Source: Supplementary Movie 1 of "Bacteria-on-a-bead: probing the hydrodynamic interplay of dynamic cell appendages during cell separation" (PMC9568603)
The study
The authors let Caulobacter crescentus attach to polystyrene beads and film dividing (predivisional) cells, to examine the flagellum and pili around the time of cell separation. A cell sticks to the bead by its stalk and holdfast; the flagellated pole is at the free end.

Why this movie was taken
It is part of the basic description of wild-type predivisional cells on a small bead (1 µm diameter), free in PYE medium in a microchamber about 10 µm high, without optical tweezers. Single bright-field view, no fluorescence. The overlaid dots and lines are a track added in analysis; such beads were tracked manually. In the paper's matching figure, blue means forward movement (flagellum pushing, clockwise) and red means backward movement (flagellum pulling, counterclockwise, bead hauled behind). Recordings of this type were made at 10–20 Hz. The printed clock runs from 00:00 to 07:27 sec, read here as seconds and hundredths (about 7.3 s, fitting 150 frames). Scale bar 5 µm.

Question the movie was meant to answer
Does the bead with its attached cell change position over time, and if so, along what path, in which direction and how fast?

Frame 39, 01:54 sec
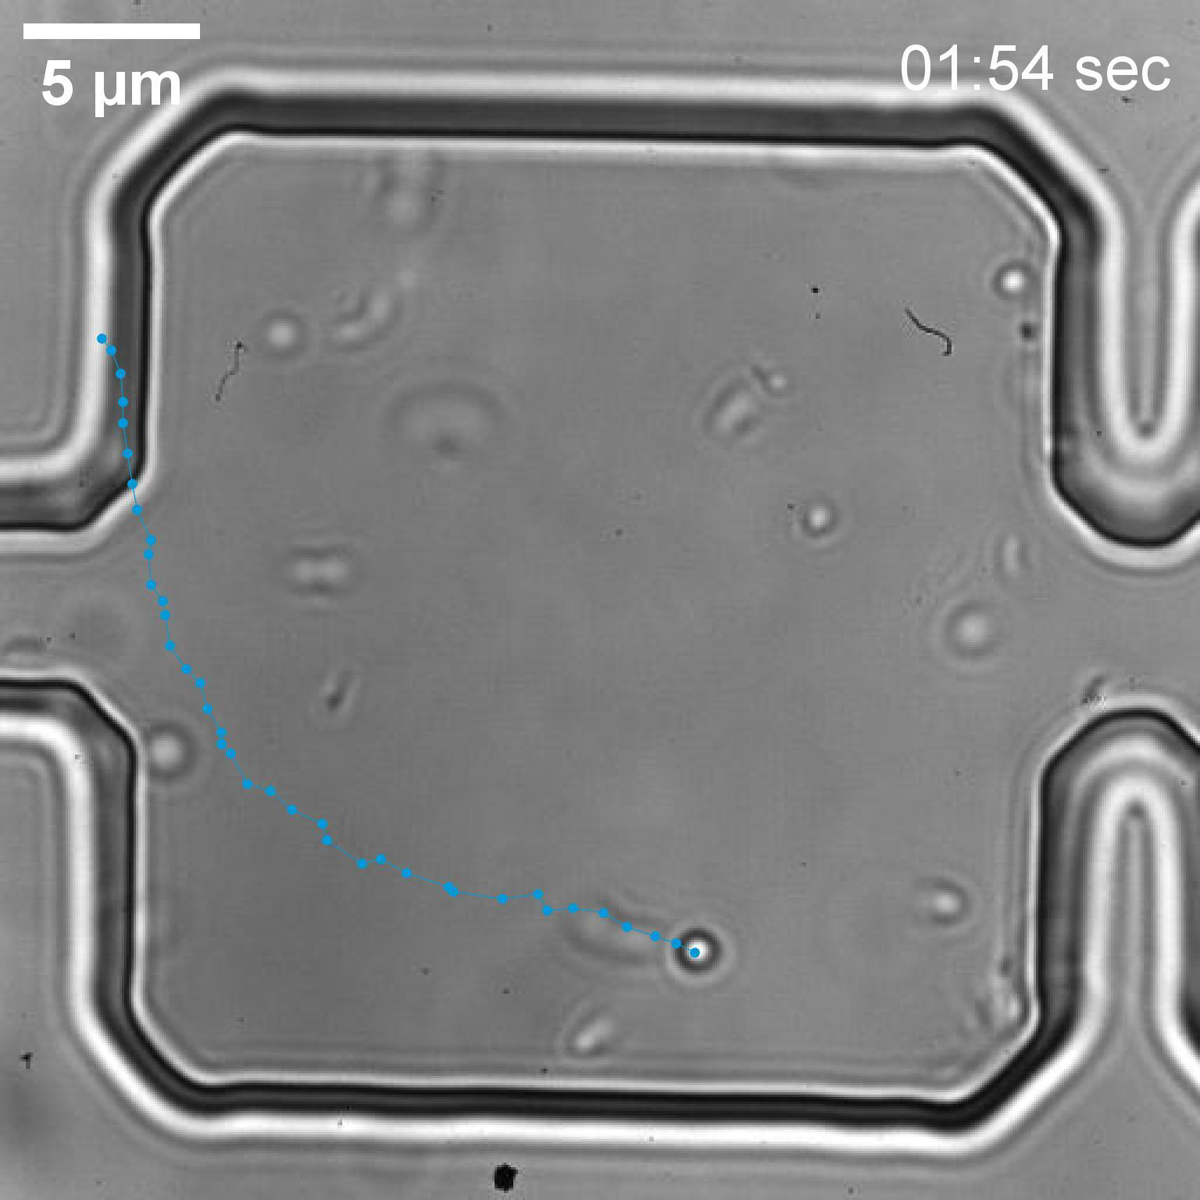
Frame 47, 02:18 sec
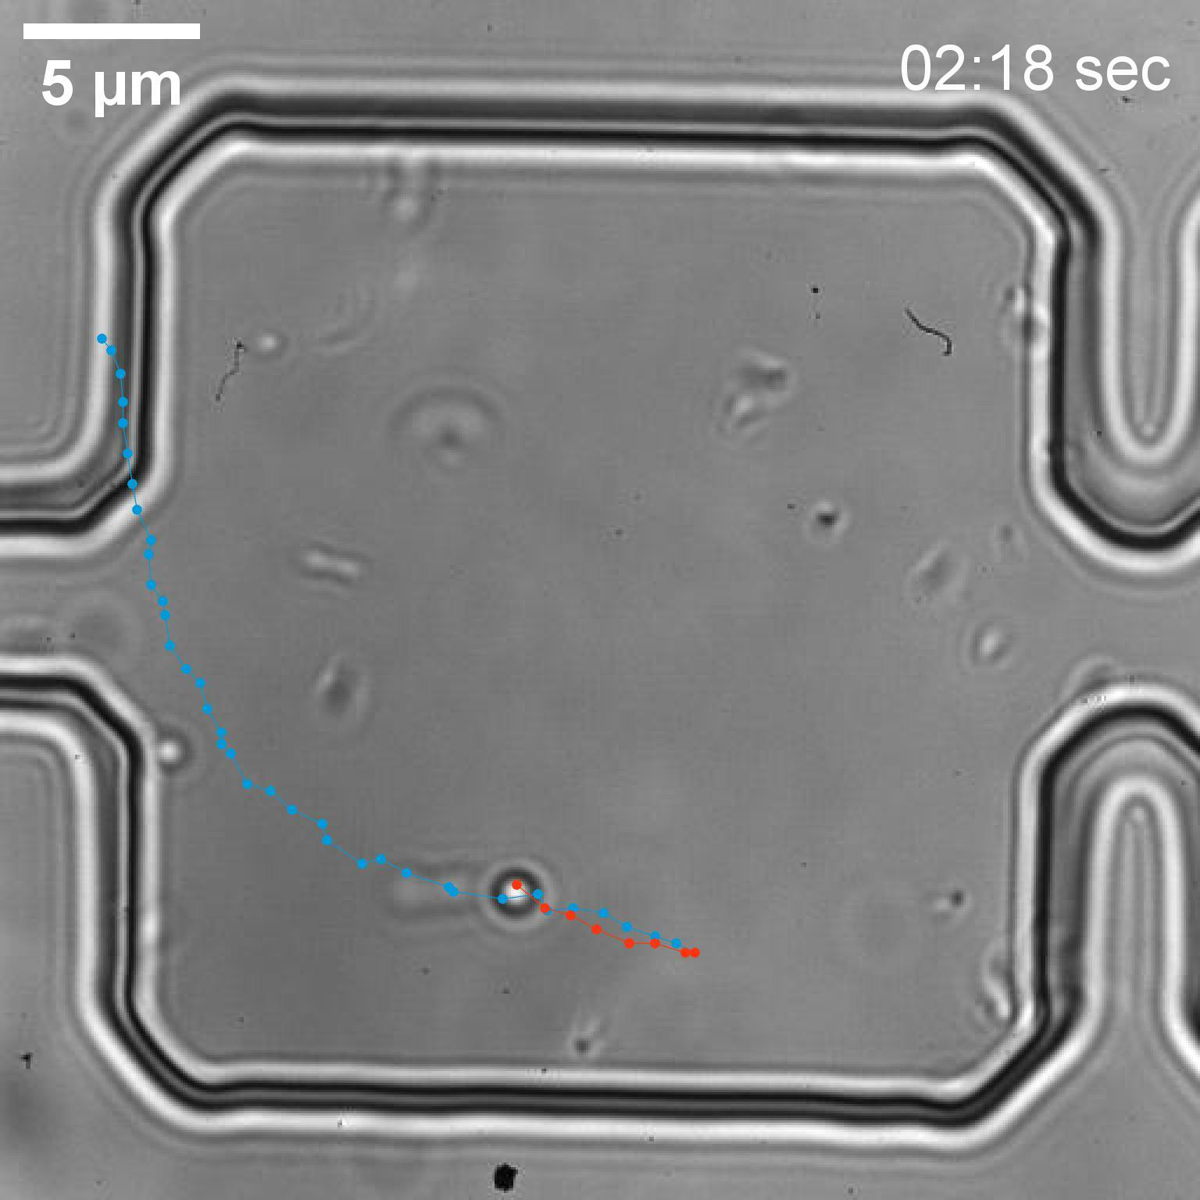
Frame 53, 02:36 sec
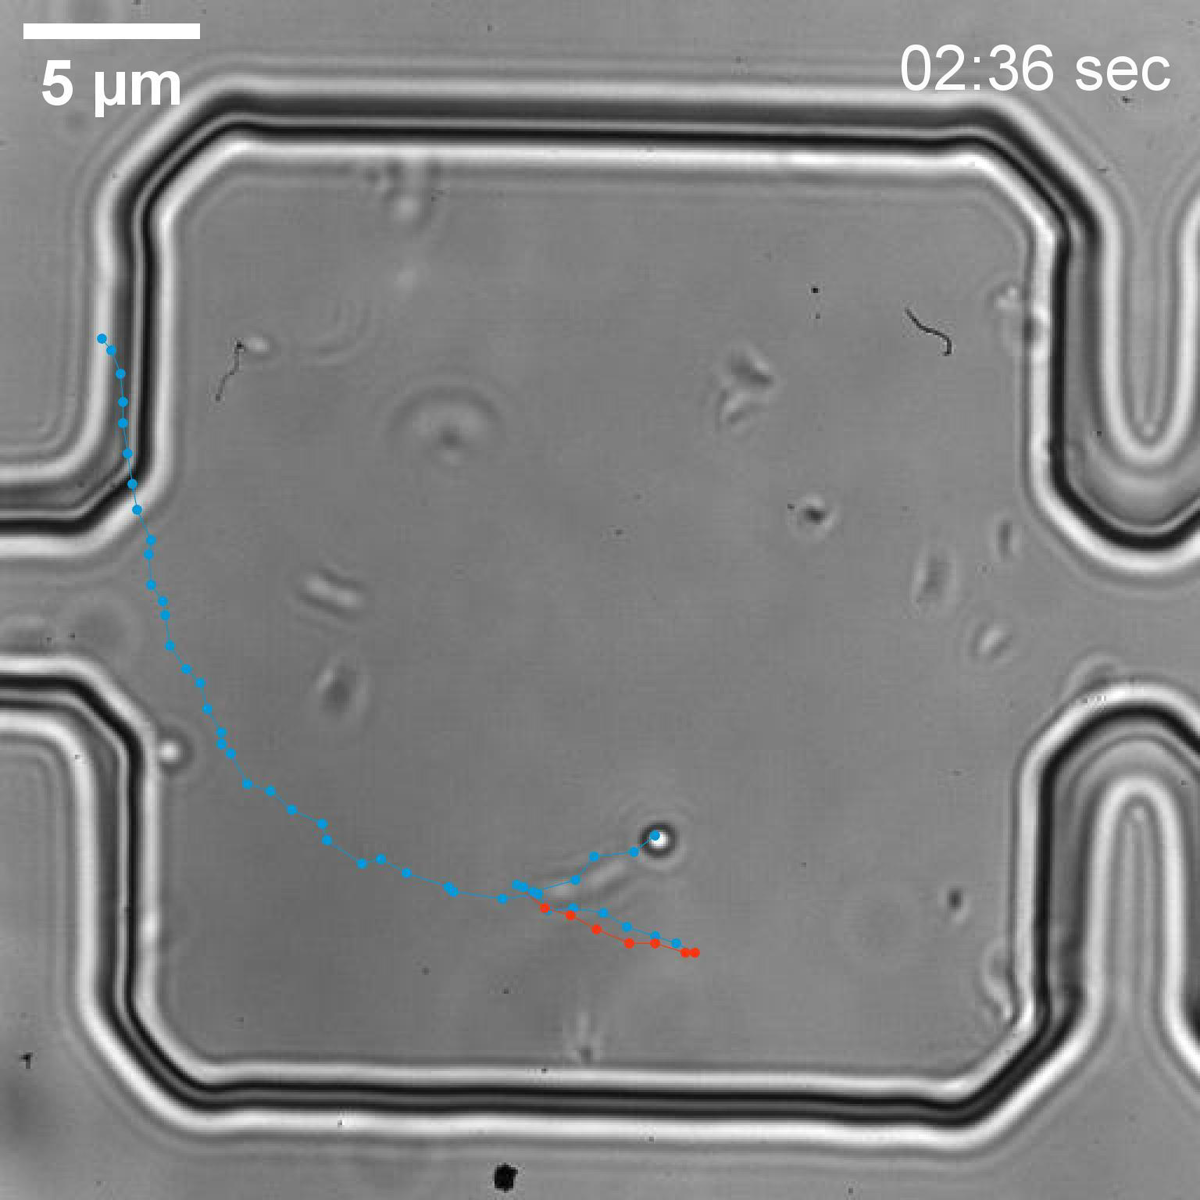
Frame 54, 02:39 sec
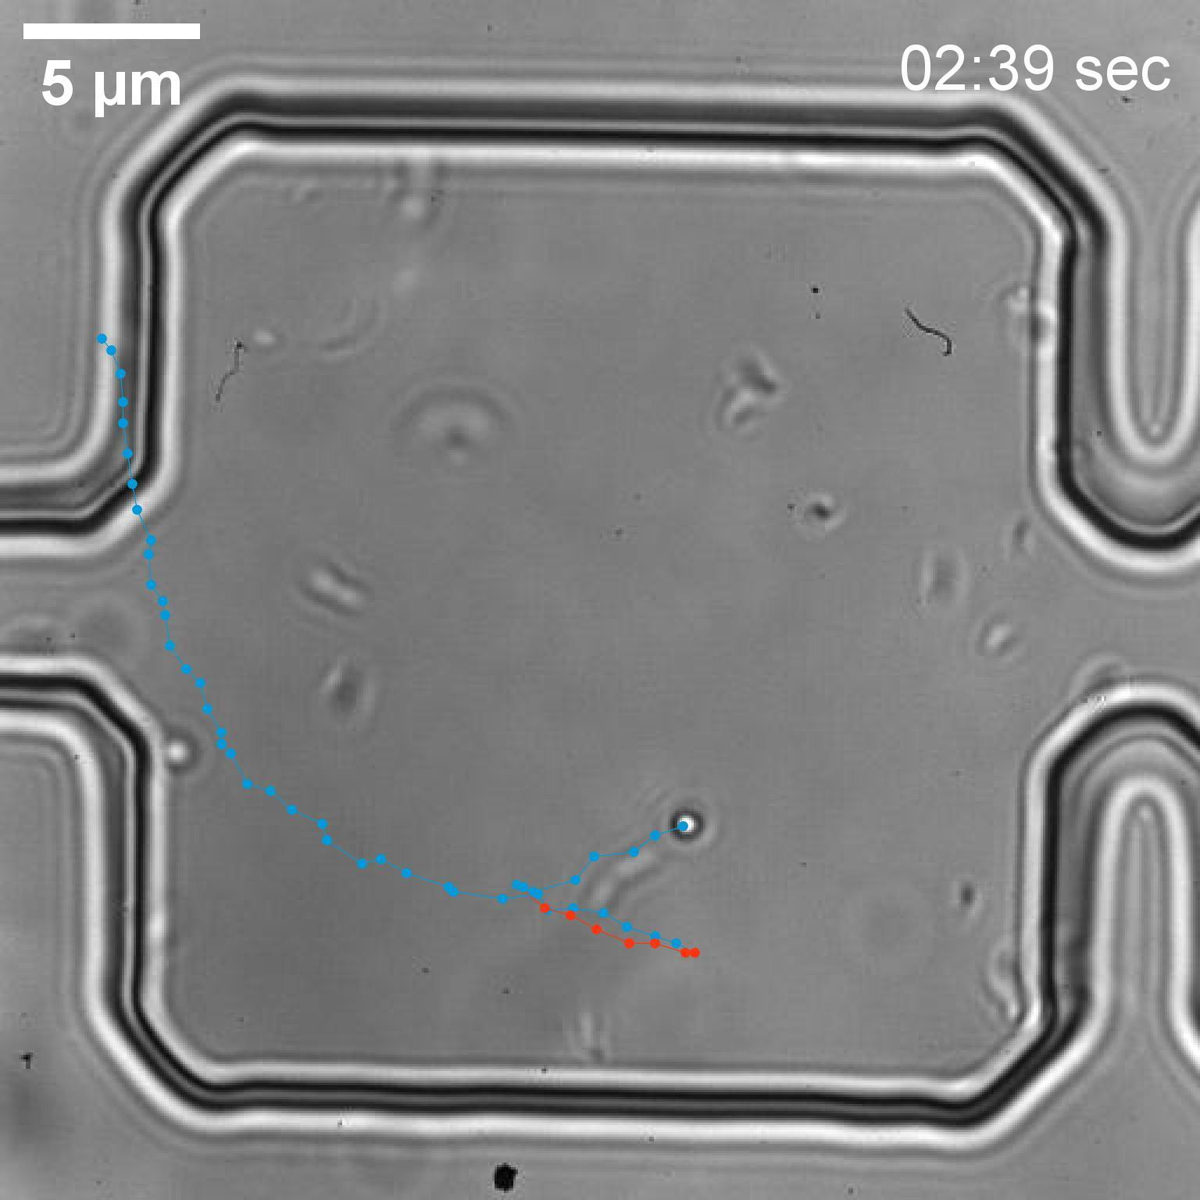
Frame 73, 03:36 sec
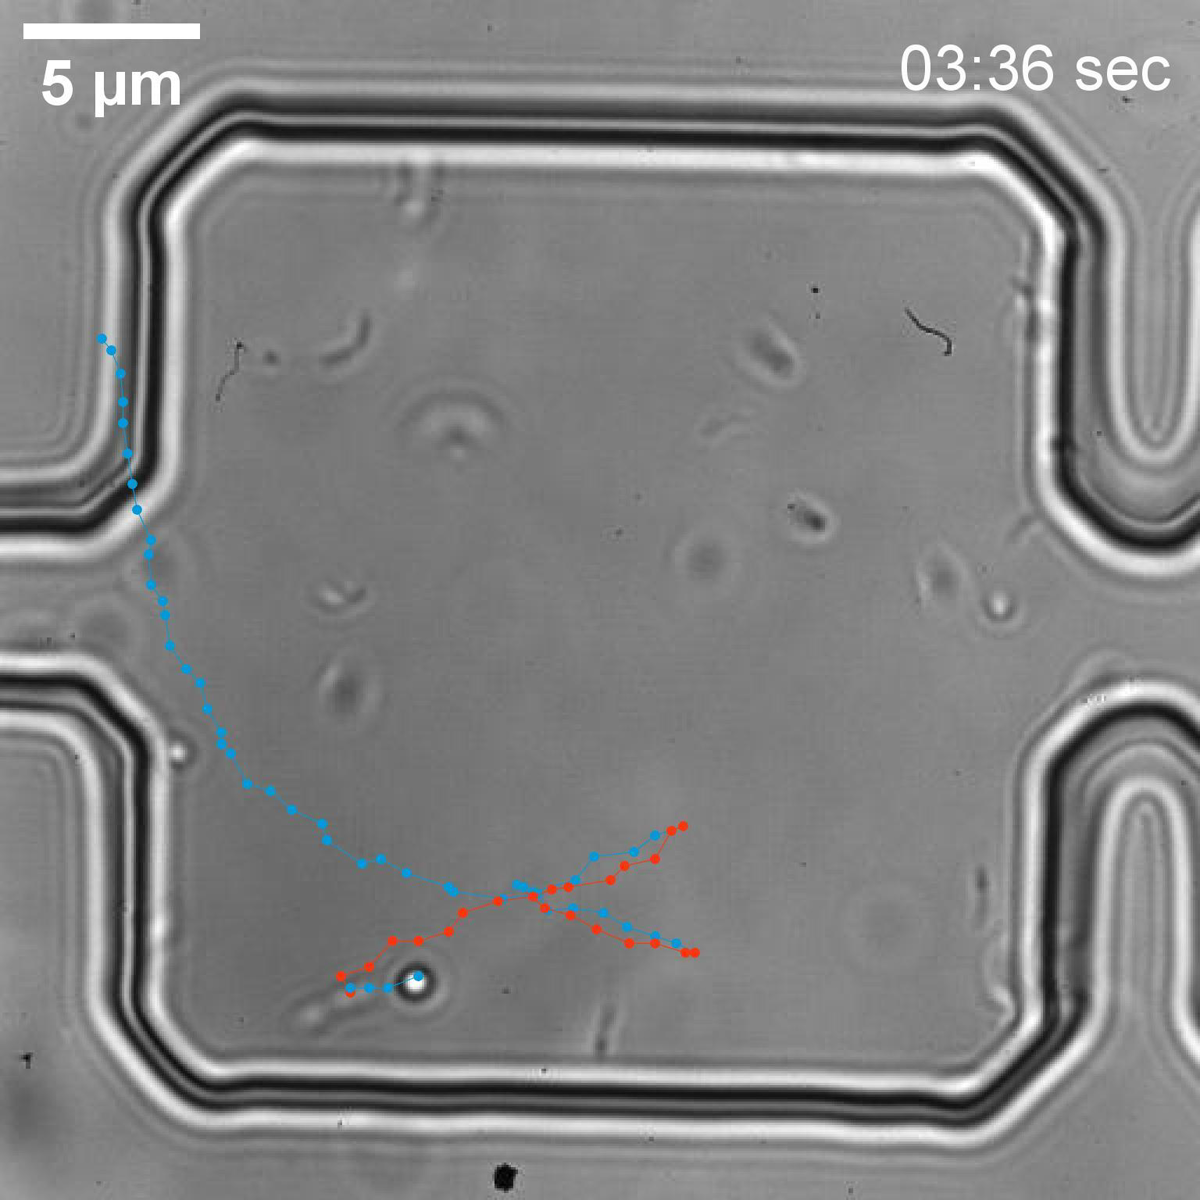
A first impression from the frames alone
Switch timing looks asymmetric: pull-to-push pauses for about 0.1 s, push-to-pull does not. In the frames and step measurements, the open-water push-to-pull switches (about 01:57 and 02:42) reverse within roughly one 0.05 s frame. All three pull-to-push switches (about 02:20, 03:25, 06:40) include about 0.1 s of near-standstill before the cell pushes again. The third push-to-pull switch happened at the wall and cannot be classed. A motor that simply flips direction should give equal pauses. It is known that the hook is under tension when the cell is pulled and under compression when pushed. The pause may therefore be the hook and filament re-seating, with or without a large flick. This is inference: a slow motor transition or a brief out-of-plane swing would look the same at 20 Hz.

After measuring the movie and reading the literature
Bead-carrying bacterium hesitates when resuming its push
One Caulobacter cell carrying a bead slowed for about three frames (0.15 s) at 3 of 3 changes from pulling to pushing and at neither of 2 open-water changes from pushing to pulling, but it did stop at the one such change made on a wall, so a general difference between the two changes is not established.

The test that would settle this, many cells at hundreds of frames per second with visible flagella, cannot be run here, and the published speed trace, read by eye, does not support a general asymmetry. What follows concerns one cell and six switches.

A Caulobacter cell fixed by its stalked pole to a bead swims either with its flagellum pushing, bead in front, or pulling, bead behind. The first reader noticed that the return from pull to push seemed to hesitate while the opposite change did not.

The hesitations are real. I re-tracked the bead without the authors' manual dots and removed stage jumps. In steady swimming the bead moves at 16.0 +/- 2.2 um/s and never below 11.8. At 3 of 3 pull-to-push switches three consecutive steps fall below 8.5 um/s, a path loss of 0.072-0.115 s. At 2 of 2 open-water push-to-pull switches the loss is 0.025-0.030 s, as expected for an instantaneous reversal sampled at 20 Hz (0.021 s on average). The cell slows to 3-8 um/s rather than stopping. An earlier, flawed extrapolation fit separated the two types less well, and the threshold and windows were set after seeing the data.

The asymmetry is not established. Two against three separate perfectly by chance one time in ten. The push-to-pull switch on the wall, which the first reader set aside, contains a two-step standstill, though contact may cause it.

The biology is familiar. The cell retraces its path within 3 degrees when it starts to pull, but departs by 49, 14 and 55 degrees when it starts to push. That resembles run-reverse-flick swimming, attributed to hook buckling and reported for Caulobacter. The nearest account, in Vibrio, describes a similar halt followed by rotation, but finds both transitions comparable in duration. Hook behaviour is not seen here. Only the first event has a large turn timed with the slow steps; the second turn is small, and in the third the body turned before the bead slowed. Slow motor reversal is not excluded. A large out-of-plane tilt is unlikely, since projected body length does not shorten.

The source paper partly contains this. Fig. 1c appears to plot the same trajectory, with crowded points at both pull-to-push turns, and the authors told reviewers that a switch looks like 'a very short stop', a sign of the flick. They do not compare the two switch types.

What remains new is small: three slow-downs of three frames each in one bead-loaded cell, which heavier load might explain. No other movie here could test it.

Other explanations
1. Real slow-downs, but their restriction to one switch type is chance: about 30%. For: P = 0.1 with 2 v 3 open-water events; wall event goes the other way; Fig. 1d read by eye gives about 3, 2-3, 1, 1 slow samples at pull-to-push and 3, 3, 1, 2 at push-to-pull (low resolution, trace appears forced through zero).

2. Slow reversal of the motor itself: about 10%. For: a stall is all that is seen, and it suits the third event. Against: two switches fit an instantaneous reversal; Caulobacter switching is described with very short or non-detectable stall. Not excluded at 20 Hz.

3. Out-of-plane swing hiding continued swimming: about 5%. Falling from 16 to 6 um/s needs about 68 degrees of tilt and a projected length near 0.4 of normal. Measured length stays 3.1-3.7, 3.3-3.5 and 3.5-4.7 um in the three events. Ring radius hardly changes in the second event; in the first and third it does change, while the focus was also moving, so some depth motion is possible.

4. Wall drag: not general, as only the second pull-to-push switch is near a side wall. Contact or debris could explain the wall standstill; untested.

5. Tracking, overlay or duplicated frames: no repeated frames, drift corrected, overlay masked.

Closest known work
Nearest: PMC4640873 (opened), Vibrio alginolyticus in 10-um chambers at 30 fps. One backward-to-forward example shows no noticeable translation for two frames, then rotation, very like this movie. It also states that the two transition types take comparable time, contrary to a general asymmetry, and cites Son et al. for ~10 ms lag plus ~10 ms flick. Differs: another species, no bead.

PMC4302598 (opened): Caulobacter swarmers undergo forward-backward-flick; very short or non-detectable stall at switches, occasional pauses. Same species, free swarmers, no dwell by switch type.

PMC8478464 (opened): Vibrio cholerae flicks only at pull-to-push, with the hook-buckling account; cites two-peak turning angles in Caulobacter.

PMC4659942 (opened): flick from hook buckling on resuming forward motion in V. alginolyticus.

PMC7568532 (Caulobacter rosettes): seen in searches, not opened. PMC4128130: not available.

Left as new: only the slow-down length (three 0.05-s steps, 3 of 3 pull-to-push events) in a single bead-loaded predivisional cell.

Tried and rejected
- Stage jumps or duplicated frames as the cause: no duplicates, drift removed.
- A first dead-time fit by extrapolating straight runs did NOT support the claim cleanly: push-to-pull 0.025 and 0.039 s, pull-to-push 0.023, 0.139 and 0.063 s, so only one of three exceeded the simulated 97.5th percentile of 0.064 s. I set it aside because one window (the 0.023 s event) included the next reversal and because the fit is biased when the cell turns by a large angle; replaced by path deficit with a simulated null, a choice made after seeing the result.
- The radial tracker failed for the bead on the wall (frames 105-123); replaced by vertical template matching, whose templates agree on the standstill but correlate only at 0.5-0.9 away from their own frames.
- The first body-angle tracker locked onto the wall at frames 69-73; replaced by background-subtracted segmentation, still noisy frame to frame.
- Dwell in Movie 4: viewed, not suitable.

